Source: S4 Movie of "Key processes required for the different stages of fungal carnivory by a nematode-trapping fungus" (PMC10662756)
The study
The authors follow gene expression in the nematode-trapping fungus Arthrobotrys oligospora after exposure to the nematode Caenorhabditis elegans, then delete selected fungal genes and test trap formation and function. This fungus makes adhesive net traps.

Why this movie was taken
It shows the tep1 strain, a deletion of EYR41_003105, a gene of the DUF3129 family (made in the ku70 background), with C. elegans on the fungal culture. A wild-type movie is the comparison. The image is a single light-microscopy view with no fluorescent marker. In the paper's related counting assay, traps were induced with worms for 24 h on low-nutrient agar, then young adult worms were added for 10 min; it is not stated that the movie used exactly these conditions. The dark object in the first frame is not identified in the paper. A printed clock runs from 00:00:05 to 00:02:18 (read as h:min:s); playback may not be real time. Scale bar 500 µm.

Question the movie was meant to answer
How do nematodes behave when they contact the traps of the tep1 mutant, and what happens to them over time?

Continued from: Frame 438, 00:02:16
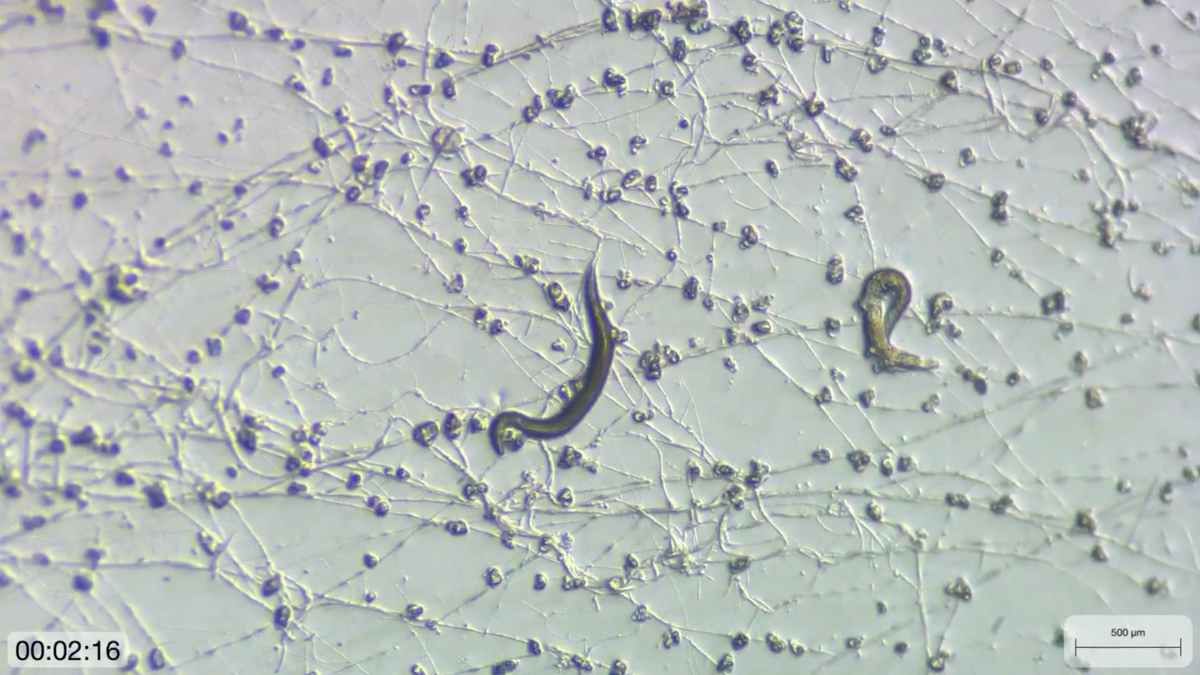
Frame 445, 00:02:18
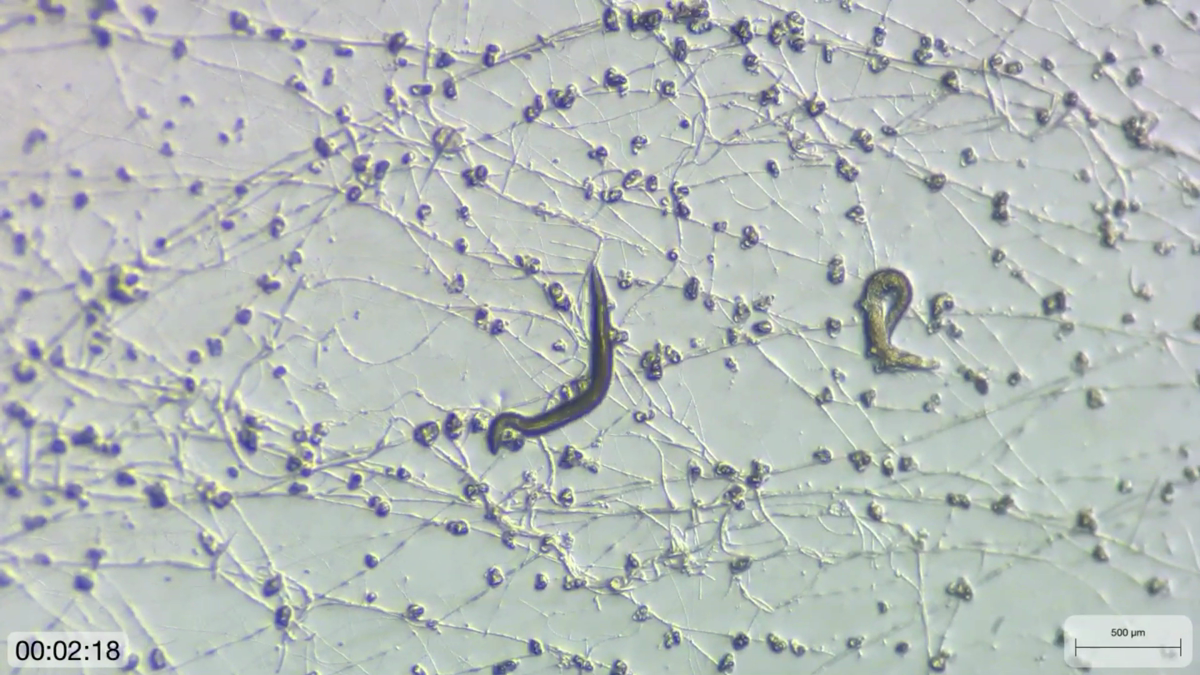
The adult ends the movie alive and flexing, but still not making progress among the *tep1* traps. Between 2:16 and 2:18 its rear third straightens steadily and the bend concentrates in the mid-body, while the tail tip shifts by only tens of micrometres and the head stays hooked around the same cluster. Body-wall muscles are therefore changing the shape of a body whose ends stay nearly fixed, as expected if the rear flank and perhaps the head are lightly held. The small trap on the rear flank remains about 40 µm from its original place, still touching the worm; the neighbouring traps have not moved. The bending is slow, so a pausing worm remains possible.

Overall, this adult passed many nets for about 95 clock seconds, then stalled for about 35 without clear escape, far longer than its earlier pauses of about a second. That fits traps that form but grip weakly, with contacts adding up. Counts of many worms, set against wild type, and longer observation are needed to establish an adhesion defect and this worm's fate. The curled worm never moved.

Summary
*Arthrobotrys oligospora* feeds on nematodes by growing looped nets. In other work, an adhesive layer on trap cells holds the worm's cuticle until hyphae pierce and digest the animal; caught worms struggle for about 15–20 min before becoming quiescent (PMC12205622). The *tep1* mutant has many compact traps along its hyphae from the first frame (00:00:05), so trap formation does not need this gene.

Once the dark object, probably a worm pick, is gone (00:00:06), an adult *C. elegans* crawls away, often at 0.2–0.4 mm per clock second. It passes many traps until about 00:01:41, with pauses of about a second and three reversals followed by turns (about 00:00:31, 00:00:40 and 00:01:12). Contacts slide from head to tail, nearly always without displacing traps; one small trap met at 00:01:32 is carried about 50–70 µm. After crossing a dense trap band the worm slows, and from about 00:01:43 it stays among several traps, its mid-body sliding no more than a few tens of micrometres. Its head swings and its rear flexes, but body bends no longer carry it forward. Weak grips may be adding up, or it may be pausing. It is still moving at 00:02:18. A curled, grainy worm nearby, probably dead, never moves.

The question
The movie answers this partly. One adult is followed: *tep1* traps repeatedly fail to hold it for about 95 clock seconds (00:00:06–00:01:41). It then makes no clear progress for about 35 seconds, while its front and rear keep bending (00:01:49, 00:02:18). In the wild-type movie, by contrast, the leading end of one worm is fixed at a trap within about five clock seconds of release and stays within roughly 0.15 mm until that movie ends at 00:02:05, while the body swings widely. This fits reduced rather than absent adhesion in *tep1*. Capture is unproven: only one small trap is shifted, and the worm does not thrash as hard as the wild-type catch. Its later fate is unknown: neither paralysis, penetration nor digestion is seen in it. One worm per strain is thin evidence, so counts of many worms are needed to attribute the escapes to loss of *tep1*.

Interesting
1. Weak grips may add up. The long stall begins just after the dense trap band, with traps along both flanks, so holding may depend on how many traps touch the worm at once. Confidence is low to moderate, because a searching pause also fits. Test: vary trap density and measure holding time and the force needed to detach worms, in mutant and wild type.

2. The trap–cuticle bond is probably the weak point. Passed traps keep their places among the hyphae and none is seen breaking off. One small trap moved with the flank and did not spring back, so some bonds may bear load. Confidence is moderate, though light sliding contact may rarely have loaded the bond, and that trap may have been pushed aside. Test: pull a cuticle-coated probe from single traps, and compare the adhesive layer by electron microscopy.

3. The mutant may still kill and digest prey. The curled, grainy worm and the pale, motionless one near the start suggest earlier catches. Confidence is low, since they could have died otherwise and been colonised later. Test: follow marked live worms on *tep1* traps for hours, imaging labelled hyphae inside them.

